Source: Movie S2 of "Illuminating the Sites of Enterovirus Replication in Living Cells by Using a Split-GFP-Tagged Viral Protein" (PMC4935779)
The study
The authors insert a 16-residue piece of a split GFP, GFP(S11), into 3A, a membrane-anchored protein of the enterovirus coxsackievirus B3. The virus infects cells that make the rest of GFP, GFP(S1-10). Neither piece fluoresces alone. They test whether this tag can be used to follow viral replication organelles in living cells.

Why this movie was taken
It is an overview of a typical field in the live-cell experiments. BGM (buffalo green monkey) cells stably expressing GFP(S1-10) were transduced with mCherry-GM130 and infected with the tagged virus. Green: tagged 3A joined to GFP(S1-10). Red: GM130, a cis-Golgi marker. Grey: bright field. Confocal, one field, about 5 to 10 h after infection, one image every 5 min, played at 4 frames per second. The same sequence is shown twice, first with all three channels, then green and red only, so time restarts partway (apparently about halfway). Scale bar 10 µm. The pinhole setting for this movie is not stated.

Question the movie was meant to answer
How do the 3A signal, the Golgi marker and the cells look over the course of infection?

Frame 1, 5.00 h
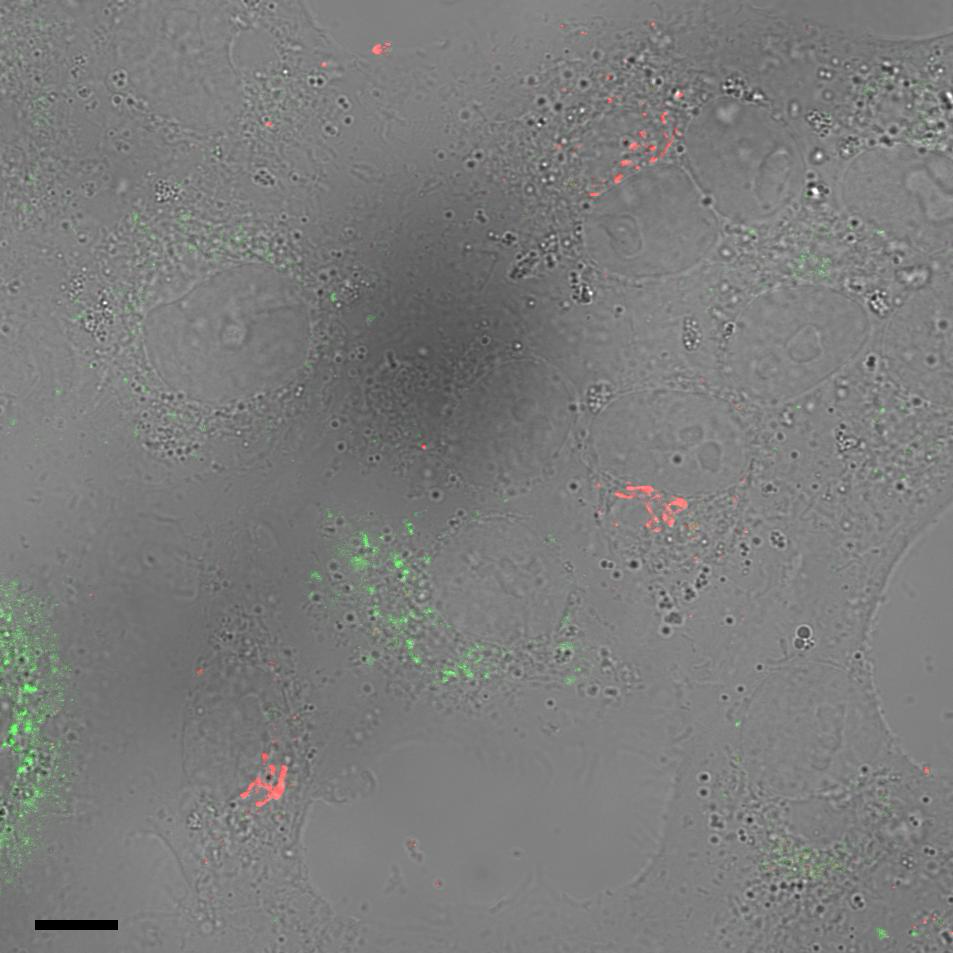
These BGM cells are at different stages of the same infection. Coxsackievirus B3 enters, its RNA is translated into one polyprotein, and viral proteases cut that into parts including 3A, which sits in membranes. From other work, 3A recruits host factors such as GBF1 and PI4KB and helps turn secretory-pathway membranes into replication organelles. Here 3A carries GFP(S11), so it fluoresces only after binding the GFP(S1-10) made by the host cell. Signal therefore reports accumulated 3A, with a lag for assembly and chromophore maturation, and not RNA synthesis itself. GM130, a cis-Golgi matrix protein, shows whether the Golgi that may feed these membranes stays intact.

At 5 h, two cells, one near the centre and one at the left edge, already hold many bright 3A puncta in the cytoplasm, in the central cell curving around the nucleus. Several others show only faint specks. Three cells have clear GM130 beside the nucleus: two as connected ribbons, one as a string of separate pieces, and all have little 3A. The bright 3A cells lack obvious GM130, which could mean Golgi dispersal or simply poor transduction. Cells remain flat and spread, with smooth nuclei and visible nucleoli, so gross cytopathic change has not begun.

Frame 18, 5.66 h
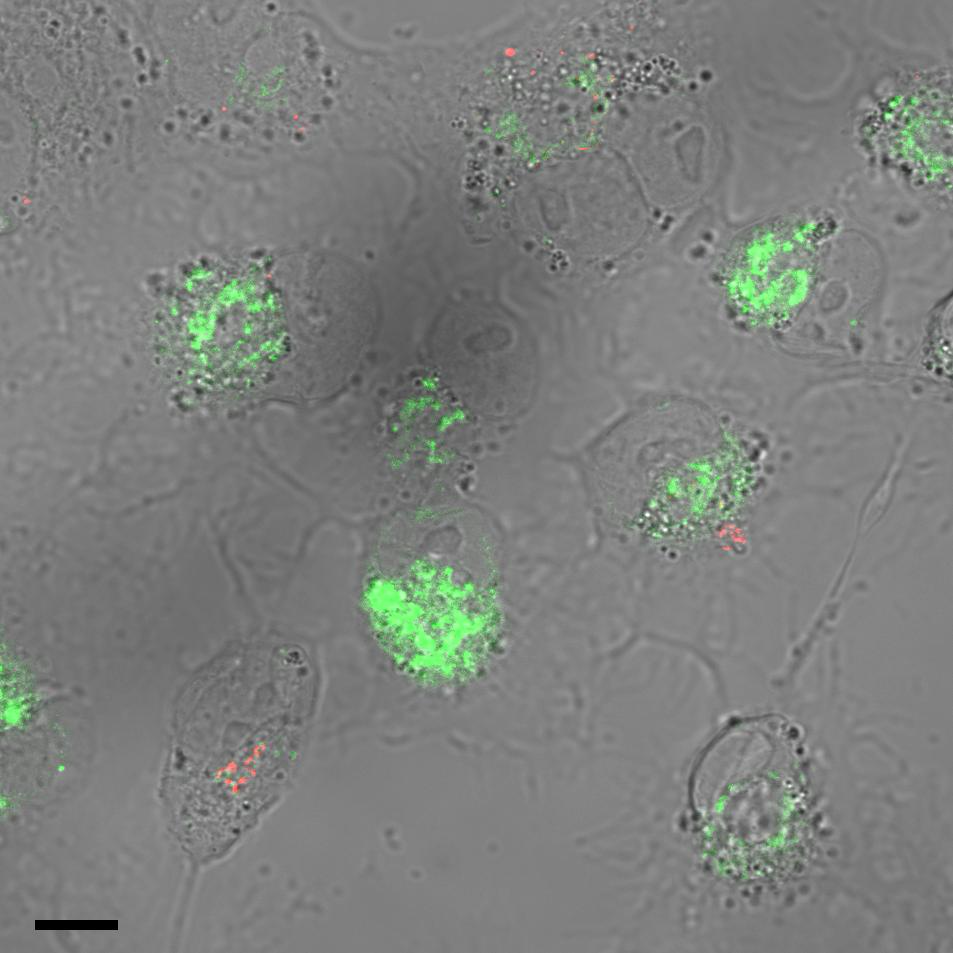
Infection now advances in most of these cells, each on its own schedule. In the cell right of centre, the GM130 ribbon breaks up and dims by about 5.2–5.3 h, just as 3A first gathers among the fragments. The two signals briefly intermingle, then 3A spreads through the perinuclear cytoplasm while GM130 there is largely lost. The uppermost GM130 cell follows the same order, which supports Golgi dispersal as one reason the brightest 3A cells lack GM130. A few 3A specks appear away from the Golgi before this. That fits other work on this virus, where the first peripheral foci match replication organelles joined to the ER and Golgi-region ones follow (PMC6561026). At 5.54 h a separate GM130 cluster appears abruptly in a small bulge at the edge of the right-of-centre cell; it may be displaced Golgi or material that was out of plane.

In the central cell, puncta become a dense mass beside the nucleus; new 3A and shrinking cytoplasm probably both contribute. Cells now retract and round, leaving thin tethers, probably as viral proteases and stress weaken cytoskeleton and adhesion. The lower-left cell contracts and its GM130 ribbon separates into short pieces that stay clustered, with almost no 3A signal, so visible 3A may lag behind the damage.

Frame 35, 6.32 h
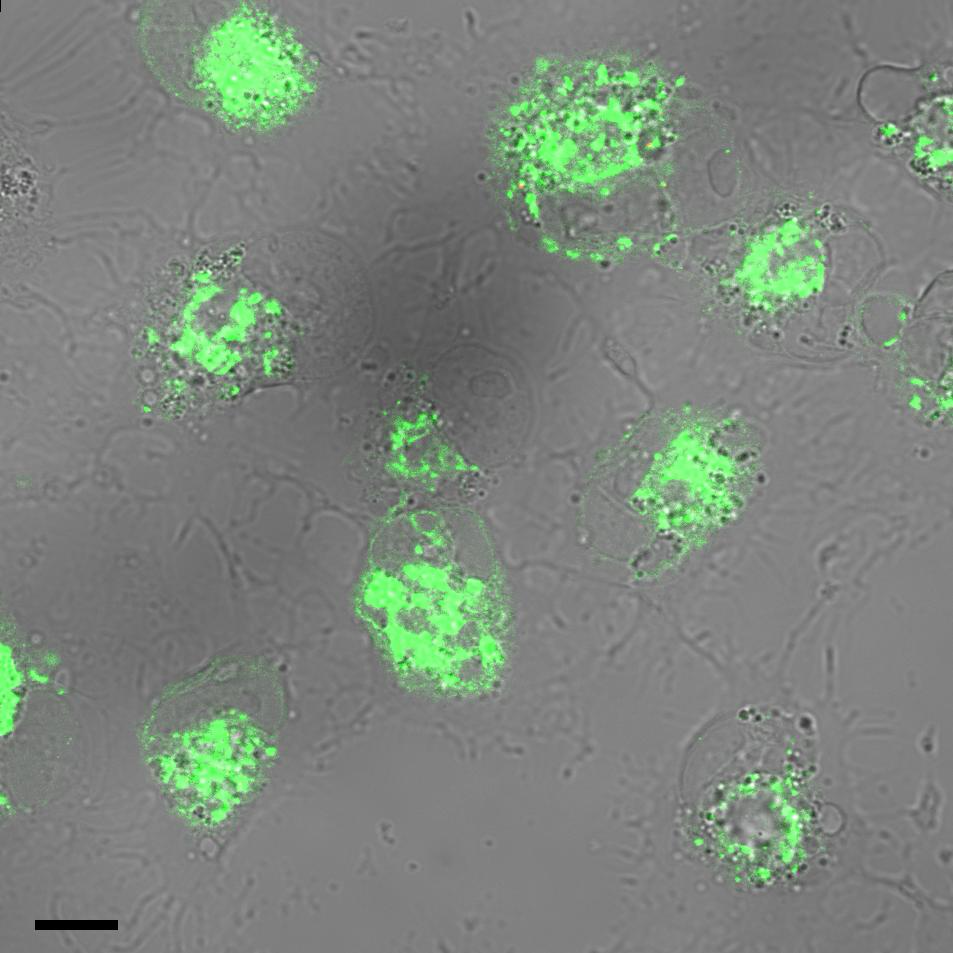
The late-starting cells now catch up, supporting the idea that visible 3A lags behind the contraction. The lower-left cell, already contracted, holds clear 3A puncta among its Golgi pieces by 5.70 h, and nearly all of its GM130 is lost in the next image, about 5 min later. Its final Golgi loss therefore coincides with the arrival of 3A. 3A fills the cytoplasm by 6.3 h. All cells brighten together at 5.70 h, the well-filled ones about 1.4-fold, so part of that jump is probably a shift in field or focus; the lower-left cell gains more. The upper-left cell goes from a faint network to a packed mass in a little over an hour at one image per 5 min, consistent with rapid viral protein synthesis. The separate GM130 cluster right of centre also disappears by 6.0 h, perhaps because its membranes scatter too finely to detect or leave the plane; strong 3A could hide remnants.

In the central cell, which started early, puncta merge into thick clumps separated by dark gaps, probably clustered replication organelles. Faint 3A also rims several nuclei, and puncta line one in the uppermost cell, suggesting nuclear envelope, adjoining ER or thin cytoplasm. The lower-right cell brightens only modestly, so accumulation rate differs as well as start time.

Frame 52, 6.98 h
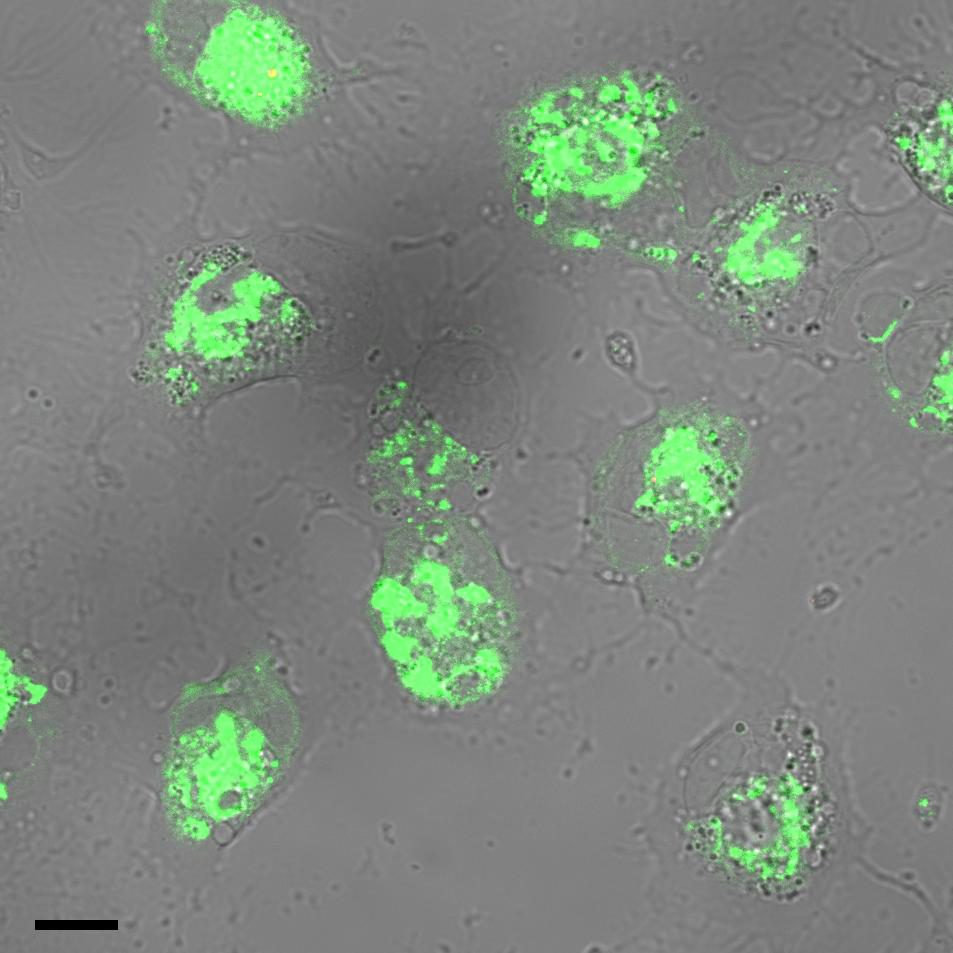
Most cells have moved from spreading their 3A to consolidating it. In the central cell, the clumps join into a few large masses along one flank and the base, leaving wider dark gaps. The lower-left cell's puncta likewise fuse into broader patches. Replication organelles probably pack together as membranes proliferate and the cytoplasm contracts, though fluorescence near saturation could exaggerate the merging. The cell to the upper right of centre gains no area of 3A and its mass ends slightly smaller, so accumulation may have levelled off there or the mass may have compacted.

The small cell above the central one goes the other way: its connected 3A network breaks into scattered puncta by about 6.5 h, perhaps as the underlying membranes fragment. A round mCherry body, about 1 µm across, comes into view within the 3A of the upper-left cell. That cell showed no clear Golgi ribbon earlier, so the body could be a Golgi remnant or an aggregate. A swelling on a thin tether rounds up by 6.9 h, consistent with continuing retraction, but the cell bodies remain largely intact.

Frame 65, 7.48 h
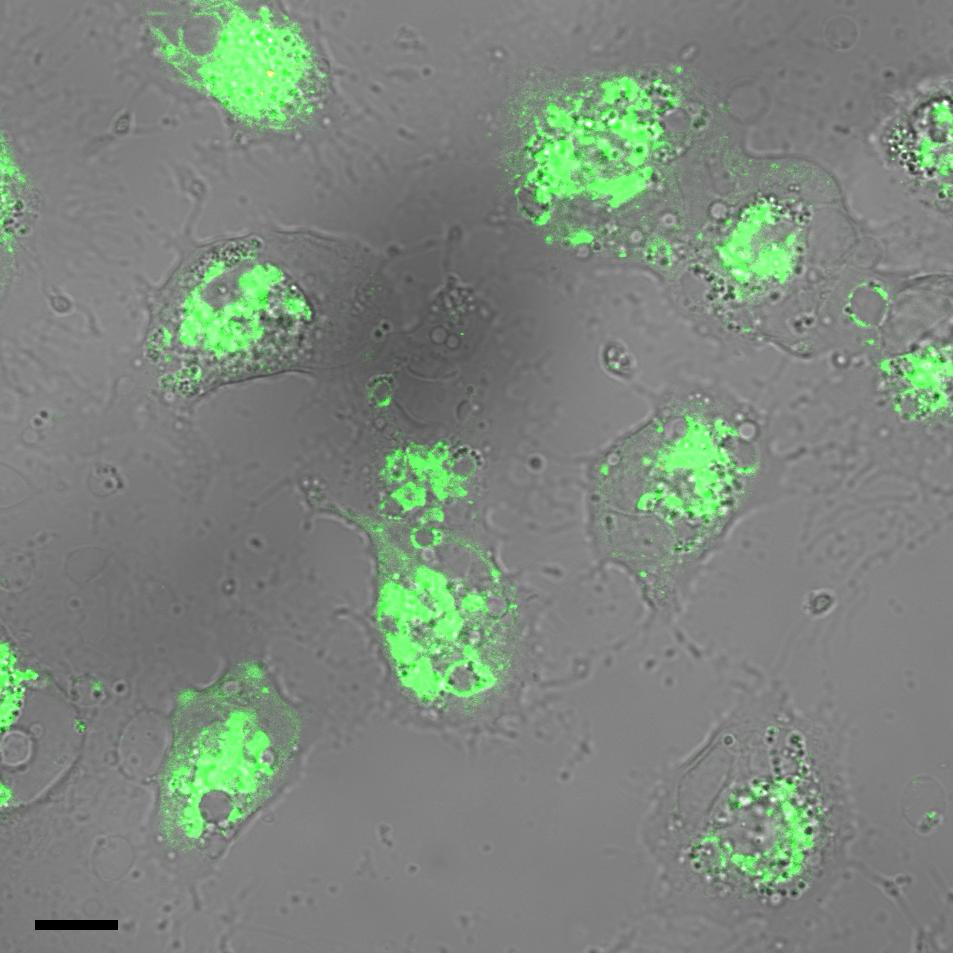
The most advanced damage is now in the small cell above the central one. The smooth, nucleolus-bearing round body beside its puncta, probably its nucleus, distorts by about 7.25 h and loses its clear outline by 7.4 h. Meanwhile the scattered 3A draws into a compact, partly ring-shaped clump. This looks like collapse of the cell, perhaps with lysis, although a focus change could contribute. 3A stays in the remains, as expected for a membrane-anchored protein. The earlier scattering of its network was therefore not a lasting fragmentation.

Elsewhere, 3A increasingly outlines round compartments. Rings sit at the top and base of the central cell and in the cell at the right edge, and a clear space in the lower-left cell enlarges within its 3A mass. These are probably vacuoles or swollen membranes bordered by 3A-bearing membrane, or packed replication organelles pressed around them. The large 3A masses otherwise change little, which fits slowing accumulation, though saturation could hide further gain.

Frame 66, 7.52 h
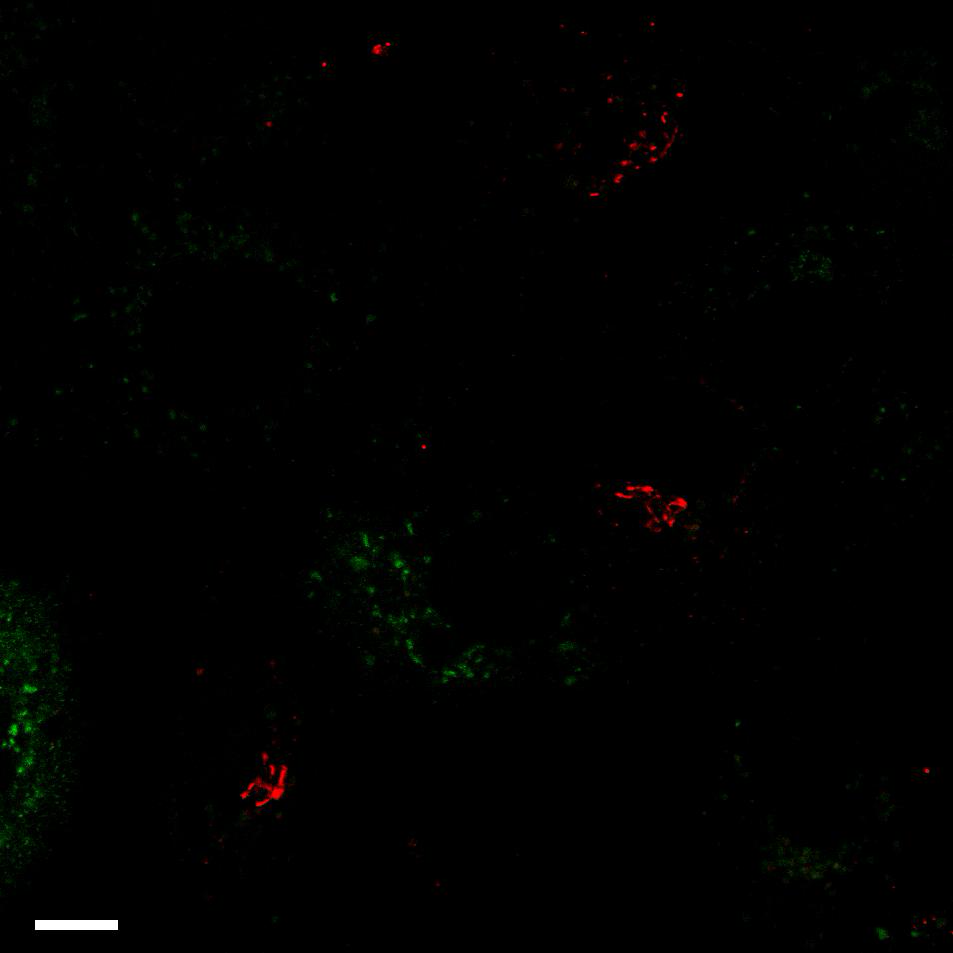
The infection has not reversed: the sequence has restarted near 5 h without bright field, so the sudden loss of 3A and return of GM130 are not biological. Labels advance about 2.3 min per image against the stated 5 min, so the previous frame was probably near 10 h. Earlier times after 5 h were therefore compressed, and durations should roughly double.

Seen without bright field, early 3A is sparse. In the central cell, puncta and short strands curve around the dark nucleus, and the left-edge cell adds a diffuse haze. Faint specks surround the nucleus of the middle-left cell. GM130 forms compact ribbons in the lower-left and right-of-centre cells, and fragments in the uppermost. Such weak 3A is unlikely to mask GM130 in the central cell, leaving early dispersal or poor transduction as explanations.

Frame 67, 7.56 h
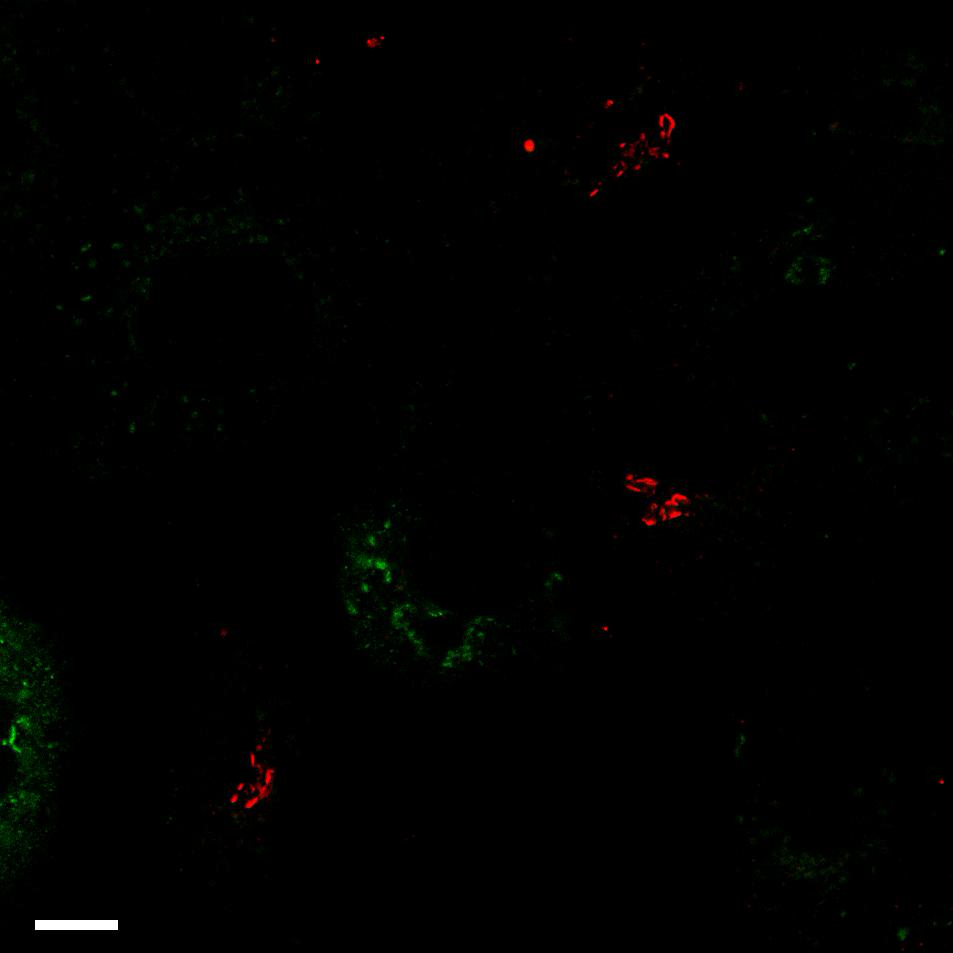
The infected cells are rearranging 3A-bearing membranes more than visibly adding to them. In the central cell, scattered puncta give way to short, connected strands, two of which border a dark pocket below the nucleus, and the outlying puncta on both flanks are gone or lie closer in. In the left-edge cell, bright dots give way to curved strands over the same haze. Such change in one interval, about 5 min, suggests mobile membranes gathering near the nucleus, perhaps with early retraction, though a small focus change could also reveal different parts of one network.

GM130 still forms elongated elements in the cells with little 3A, although the right-of-centre ribbon now looks like two groups and one uppermost element loops into a ring. This is Golgi rearrangement, not yet dispersal. A round mCherry body beside the uppermost Golgi is new to this plane; its identity is unclear.

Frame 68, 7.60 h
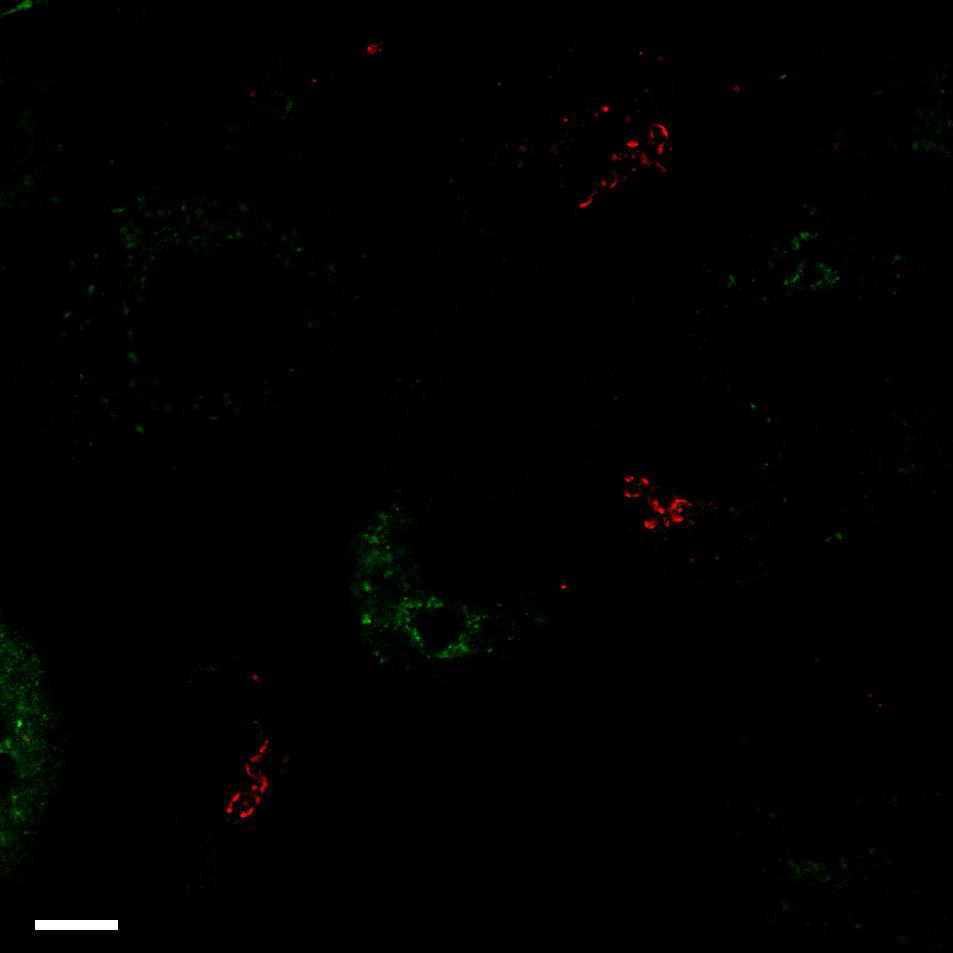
The infected cells keep reshaping 3A membranes while most gain little 3A in this interval. In the central cell, the two strands beside the dark pocket below the nucleus are now joined by puncta, so 3A nearly encircles it, although the cell's total 3A signal is almost unchanged. The pocket could be a vacuole, or cytoplasm from which these membranes are excluded. The middle-left cell's specks around its nucleus also hold steady overall. Only the upper-right cell brightens clearly, by about a third in its small perinuclear patches, though focus may contribute. In the left-edge cell, the curved strands have already given way to haze and dots, so the earlier strand formation there was transient or focal-plane dependent.

Where 3A remains low, GM130 elements are curling and separating: open rings of short pieces appear in the lower-left and right-of-centre Golgi, and the uppermost is more scattered. This may be early ribbon unlinking, but the Golgi stays beside the nucleus. The round mCherry body has vanished, so it was probably mobile or out of plane.

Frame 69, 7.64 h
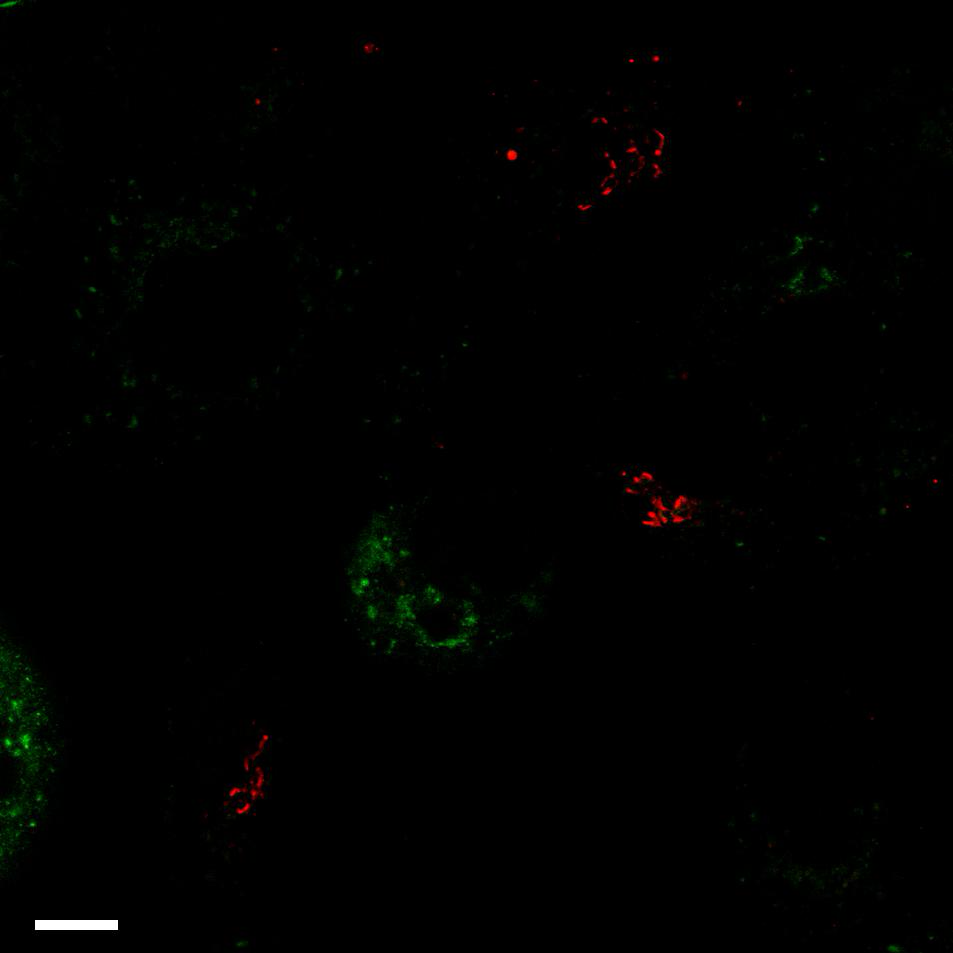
The central cell now starts to gain 3A as well as rearrange it: its signal in this plane is about a third higher than in the previous image, about 5 min earlier, and covers more of the cytoplasm, although focus could contribute. This suggests that viral protein is beginning to accumulate faster there. 3A has bordered the pocket below the nucleus for several images, now as thicker clumps with a continuous strand along its base. The pocket is therefore a lasting structure, probably a vacuole or a membrane-excluding region. Flank puncta look larger and rounder, and the left-edge cell has brighter clumps over its haze, so 3A membranes may be clustering. The middle-left and upper-right cells stay dim and change only slightly.

In cells with little 3A, the Golgi is flexing more than dispersing. The lower-left GM130 ring has opened but its elements remain close together, and the right-of-centre Golgi stays compact. Only the uppermost Golgi looks more spread, as short, separated pieces, suggesting further unlinking there. A round mCherry body has reappeared near it, favouring movement in and out of the plane over true loss.

